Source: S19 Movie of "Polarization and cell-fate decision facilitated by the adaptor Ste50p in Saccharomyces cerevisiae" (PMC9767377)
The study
The authors expose Saccharomyces cerevisiae to the mating pheromone α-factor, film single cells, and follow where the pheromone-signalling adaptor Ste50p is and how much of it there is. Pheromone can arrest cells in G1 and make them grow a mating projection, called a shmoo, but individual cells in a population respond differently.

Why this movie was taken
It is one of a set of examples of the different responses of single cells and mother/daughter pairs; this one follows a mother and its daughter. The cells are a ste50Δ bar1Δ strain carrying GFP-tagged STE50 on a low-copy centromere plasmid under its natural promoter, treated with 2 µM α-factor. Left: Ste50-GFP epifluorescence (green; brightness reflects Ste50p level). Right: DIC of the same field, showing cell shape. The paper gives 10 min intervals for its time-lapse imaging and eight hours for this set; no clock or scale bar is visible in the frames seen.

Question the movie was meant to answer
How do the shape of the mother and daughter and their Ste50-GFP signal behave over time in pheromone?

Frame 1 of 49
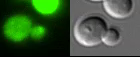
A budding yeast mother and her small daughter are still joined at the neck, both rounded, with no mating projection in DIC. In haploid a cells like these, α-factor binds the receptor Ste2, whose G protein releases Gβγ. Gβγ recruits the scaffold Ste5 and helps activate Cdc42 and the kinase Ste20, which starts the MAP kinase cascade Ste11, Ste7, Fus3/Kss1. Ste50p binds Ste11 and helps bring it to the membrane where Ste20 can reach it, so its level and position could shape the response. Fus3 activates Far1, which arrests cells in G1 and helps polarise growth into a shmoo. Without the protease Bar1, the cells cannot degrade the pheromone, so the stimulus should last.

The pair is probably past Start, so the attached daughter may have to finish dividing before G1 arrest; the frame cannot show whether cytokinesis is complete. Ste50-GFP, the only Ste50p here, is moderate and diffuse through the mother. The daughter has a brighter area on the side away from the neck, possibly polarised Ste50p, though vacuole exclusion or focus could also produce it. The neighbour's saturated signal shows how much Ste50p level varies between cells, probably partly through plasmid copy number.

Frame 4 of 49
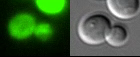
The daughter is taking nearly all of the pair's growth. Over about 30 min, if frames are 10 min apart, she widens by roughly a fifth in DIC while the mother stays the same size. The daughter enlarges evenly and stays round, as buds do in G2/M when Clb-Cdk1 has switched growth from the tip to the whole surface. She is therefore probably still a bud fed with secretory vesicles by her mother, completing the cycle despite pheromone, although a newly divided G1 daughter could also grow this way. Neither cell shows a projection.

Ste50-GFP dims in the daughter at first, then recovers until she looks slightly brighter than her mother. Because she is also larger, her total Ste50p has probably risen, by synthesis or by diffusion through the neck if it is still open; focus may contribute. The bright area away from the neck does not persist and the signal is later strongest across her middle, which weakens my suggestion of polarised Ste50p. The mother's signal is diffuse and nearly steady.

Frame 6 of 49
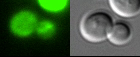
The daughter keeps growing evenly and more slowly, widening by a little under a tenth in DIC over about 20 min while the mother holds her size. Neither cell has committed to a projection, so polarised growth toward a shmoo has not visibly begun in either one.

Inside the daughter, the region richest in Ste50-GFP shifts from her middle to the neck side, then to the side away from the neck. A stable pheromone-induced polarity site would more likely persist, with growth following it, yet her outline stays round. More probably, an enlarging or moving vacuole excludes Ste50p and crowds it into the remaining cytoplasm, which would fit her persistently dimmer flank; focus could add to this. The mother's Ste50p remains diffuse and nearly steady.

The signal joining the two cells at the neck becomes fainter. That could mean cytokinesis is closing the cytoplasmic connection, but DIC shows no clear change at the neck, so this remains a guess.

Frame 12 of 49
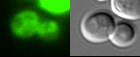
Neither cell has begun a projection or a new bud over about an hour, at 10 min per frame. After nearly two hours of filming in all, this fits pheromone-induced G1 arrest, probably through Far1, although slow cycling would look similar. The daughter still grows evenly, widening by about 8%, more slowly than before, and the mother barely enlarges. The daughter's total Ste50p rises by roughly a fifth, about as much as her volume, so she probably gains it by growing and not by a special induction.

The daughter gathers Ste50-GFP beside the neck for about 20 min, then loses this concentration, leaving the signal more even and slightly stronger on her far side. It may be transient polarity left from cytokinesis or an abandoned pheromone site, but no growth follows it. Her flank stays dim throughout, so cytoplasm crowded around a vacuole remains a good alternative.

The mother's Ste50p becomes patchy without changing its average, with dim areas probably marking vacuoles, since DIC shows rounded internal outlines. Signal again bridges the neck, so its earlier fading was not good evidence of closure; blur prevents judging whether the cytoplasms connect. In the last 10–20 min the Ste50p-rich neighbour changes from a smooth curve to a corner facing the pair, perhaps a blunt projection or only cells packing together.

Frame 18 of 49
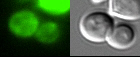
The daughter now loses Ste50p before her mother does, so the two are probably separate compartments. Over about an hour at 10 min per frame, the daughter's mean Ste50-GFP falls by about a fifth, mostly in the first 50 min, with the loss in her bright cytoplasm while her dim flank hardly changes. Her mother holds steady for about 40–50 min and then dims by roughly a tenth. Bleaching alone would probably dim both together. The daughter widens by about 3%, roughly 10% in volume, so dilution may account for part of her fall; turnover outpacing synthesis, an internal rearrangement or focus could supply the rest. The signal bridging the neck fades, leaving a sharp step between the cells. Freely shared cytoplasm should even this out, so my guess that cytokinesis is complete is stronger.

A compact Ste50p-rich patch remains on her side away from the neck as the rest dims. It could mark a polarity site, but no projection grows there. The mother's Ste50p becomes somewhat more even. Her border near the neighbour looks slightly angular in DIC just as the neighbour's corner reaches it, so contact between crowding cells explains this better than early polarised growth. Neither cell buds, consistent with continued arrest.

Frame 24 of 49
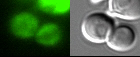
The pair's imbalance closes mainly because the mother loses Ste50p while the daughter holds hers. Over about an hour, at 10 min per frame, the mother's Ste50-GFP falls by nearly a fifth. The daughter's average rises by only about 5%, but she also widens by 4–5%, so her total rises by roughly 15%. She must probably keep synthesising Ste50p to avoid dilution, and my suggestion of poor plasmid inheritance now looks unlikely. By the end her brightest cytoplasm about matches her mother's. The mother's dimming may reflect turnover, bleaching or focus.

The cells also look more clearly separated. The single bright point at the neck in DIC lengthens into a line along their contact while the Ste50-GFP gap there darkens, as expected if cytokinesis is finished and the walls have parted, although DIC contrast sharpens too.

The daughter's compact patch disperses by about 20–30 min, and Ste50p then surrounds a dim, elongated centre. This strengthens the vacuole-exclusion explanation over a stable polarity site. In the mother, rounded outlines shift repeatedly in DIC, probably vacuoles moving or remodelling.

Neither cell forms a bud or clear projection after nearly four hours, consistent with arrest without visible shmoo growth. The mother's slightly angular border where the neighbour touches her persists without extending.

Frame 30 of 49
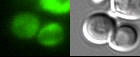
The daughter's cytoplasm becomes divided around a growing internal compartment, probably her vacuole, and Ste50p crowds into what remains. Over about an hour, at 10 min per frame, a small rounded outline in DIC expands into a broad smooth region. Over the second half hour, Ste50-GFP sharpens into two bright areas on opposite flanks, with a dim band between them. A single pheromone polarity site should give one cap with growth following it, but her outline stays round, so this again favours vacuole exclusion. Some Ste50p could still gather at the cortex.

The daughter's brightest cytoplasm now exceeds her mother's. Her total Ste50-GFP rises by nearly a fifth while she widens by about 3%, so crowding alone does not explain the gain and continued synthesis is likely, though focus may contribute. The mother dims by a further tenth in the first 40 min and then levels off, so her loss of Ste50p appears to stop here. In the mother, curved internal outlines rearrange, probably vacuole remodelling. Neither cell buds or extends a projection after nearly five hours, consistent with prolonged arrest without shmoo growth.

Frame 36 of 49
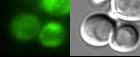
Both cells now enlarge slowly, the mother by resuming growth and the daughter by continuing hers. Over about an hour, at 10 min per frame, each widens by roughly 4–5%. The mother does so mostly by moving her border away from the daughter, and becomes slightly oval. This could be early, weakly polarised growth, but no narrow tip forms. Her rounded internal outlines give way to a broad, smooth compartment on the daughter's side, probably a fusing or swelling vacuole that may contribute to the enlargement. Her Ste50-GFP falls in the middle, where this compartment forms, but hardly changes in the cytoplasm away from the daughter, so exclusion explains the dimming better than further loss of protein.

The daughter's flank facing the neighbour brightens within about 20 min and stays richer in Ste50p than her opposite flank. This lasting asymmetry makes a polarity site more plausible than before, but her round outline and persistent dim middle still suit cytoplasm crowded around a vacuole. Her total Ste50-GFP rises by about an eighth, in step with her volume, while the neighbour dims, so she is probably still making Ste50p at about the pace of her growth. Neither cell buds, consistent with continued arrest.

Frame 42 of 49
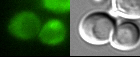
Both cells are now arranged front to back, with cytoplasm at one end and a vacuole at the other, and the mother may be starting weak polarised growth. Over about an hour, at 10 min per frame, the mother's smooth compartment becomes a sharply outlined sphere on the daughter's side, almost certainly her vacuole. Ste50-GFP is dim there and stronger on the opposite side, where her border advances by roughly another 5% of her length and tapers slightly. Growth directed by Cdc42 could explain that shape, but a vacuole pushing cytoplasm aside would give the same Ste50p pattern.

The daughter's Ste50p-rich cap facing the neighbour broadens as the cytoplasm there deepens in DIC, and her Ste50p level stops rising. The cap looks compact only in the last frame, when her whole signal drops by nearly a tenth, so focus may explain it. That end bulges by a few percent, giving a faint egg shape without measurable elongation. A cap lasting over an hour keeps a polarity site possible, but it lies somewhat inside the edge, and cytoplasm crowded beside a vacuole explains it equally well. Neither cell forms a bud or a narrow shmoo tip.

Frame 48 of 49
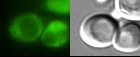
The mother's vacuole swells to about two thirds of her width, confining Ste50p to a rim with a thicker crescent away from the daughter. Over about an hour, at 10 min per frame, the sphere widens by roughly 15% in DIC, mostly around the midpoint, and Ste50-GFP then resolves into a ring around a dark centre. Sharper focus may help, but matching outlines in both channels make vacuole exclusion the best explanation, more so than recruitment to the membrane. The mother lengthens by about 7% and hardly widens, at least as fast as in the previous hour, and the crescent lies in her tapered end. Weak polarised growth could do this, but the vacuole gains about as much width as she gains length, so swelling could account for much of it. Her cytoplasm away from the daughter keeps about the same Ste50-GFP.

The daughter's cap is broad again within 10–20 min, filling the granular cytoplasm opposite her vacuole. Its compact look was therefore brief and is weak evidence for a polarity site, although polarity could still have helped position that cytoplasm. She remains richer in Ste50p than her mother. After nearly eight hours neither cell has budded or formed a narrow shmoo tip: both appear arrested, with at most weak polarised growth, despite their different Ste50p histories.

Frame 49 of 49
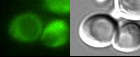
Neither cell changes its response in this last step, about 10 min at the stated interval. The daughter's cytoplasm opposite her vacuole stays rich in Ste50p. Its Ste50-GFP looks slightly brighter, most of all on the side away from her mother, but a difference this small between two neighbouring frames could be focus and is not good evidence of new synthesis or a renewed polarity site. Her outline does not advance there.

The mother's Ste50p still forms a shell around her large vacuole, with the thicker crescent away from the daughter. The shell looks softer although her DIC outline is nearly unchanged, so focus probably explains it.

The pair ends after about eight hours unbudded and without a narrow shmoo, consistent with lasting pheromone arrest. The daughter's higher Ste50p has not visibly produced a stronger projection, so Ste50p level alone does not predict shape in this pair.

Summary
Α-Factor acts through Ste2 and Gβγ to drive the Ste11–Ste7–Fus3 cascade. Ste50p helps Ste11 reach its activator at the membrane, and active Fus3 can arrest cells in G1 and direct growth into a shmoo. Times assume 10 min per frame. The daughter, probably a bud still finishing her cycle, grows evenly and fast for about the first hour, then keeps widening by about 2–5% an hour from about 2 h on; her mother barely enlarges until about 5 h. From about 2 to 3 h the daughter's Ste50p falls by about a fifth, before her mother's does, suggesting separate cytoplasms. The mother then loses about a third between roughly 2.7 and 4.5 h and levels off. The daughter keeps pace with her growth and then gains, probably through continued synthesis, so her brightest cytoplasm matches her mother's by about 4 h and exceeds it by 5 h. From about 5 h, growing vacuoles increasingly shape where Ste50p lies. The mother becomes slightly oval from about 6 h and ends with Ste50p in a rim around a large vacuole; the daughter ends with a Ste50p-rich cap opposite hers. Neither buds or forms a narrow shmoo in 8 h, consistent with lasting arrest.

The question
The movie answers this partly. Shape is clear: the daughter grows early as a round cell and ends faintly egg-shaped, the mother becomes slightly oval and tapered, and neither forms a clear projection (frames 1, 12, 24, 42, 49). In the companion movie labelled as mother and daughter both forming shmoos, projections are obvious; in the one labelled slight shmoo, the cell becomes only egg-shaped, so a slight shmoo in this mother cannot be excluded. Ste50-GFP follows different courses: the mother falls mainly between frames 17 and 28 and is then nearly steady outside her vacuole, while the daughter dips (frame 18), holds (frame 24) and finishes brighter (frames 30–49). The movie does not settle whether her cap is pheromone-directed polarity or cytoplasm displaced by a vacuole; its compact look (frame 42) lasts one frame. Focus, bleaching and crowding prevent exact Ste50p amounts; the slight-shmoo cell also loses about half its signal. Without an untreated control or cell-cycle marker, arrest is inferred.

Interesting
1. The mother's vacuole swells to about two thirds of her width while she lengthens (frames 36–49). In other work, pheromone-arrested cells that cannot polarise actin grow large, and vacuole expansion is known in old cells (PMC6386581). Prolonged arrest, ageing or nutrient stress could cause it here. I am confident it is a vacuole, unsure of the cause. Label it with FM4-64 or Vph1-mCherry, with and without α-factor, in fresh medium.

2. The daughter's vacuole and Ste50p-rich cytoplasm occupy opposite ends (frames 42–49). Weak Cdc42 polarity might organise this interior without building a shmoo, or the vacuole may simply displace cytoplasm. My confidence is low. Image a Cdc42-GTP reporter, Ste50p and a free cytosolic fluorescent protein together in z-stacks; Ste50p enriched beyond the free protein would argue against simple displacement.

3. The neighbour, richest in Ste50p, turns from round to cornered where it faces the pair (frames 11–18), and its saturated Ste50-GFP falls below saturation by about frame 35. The corner may be a blunt projection or packing. Turnover exceeding synthesis, growth dilution, plasmid loss or bleaching could explain the dimming; I am fairly sure of both changes, not their causes. Film it whole, compare integrated with plasmid STE50-GFP, vary light exposure, and chase after cycloheximide.

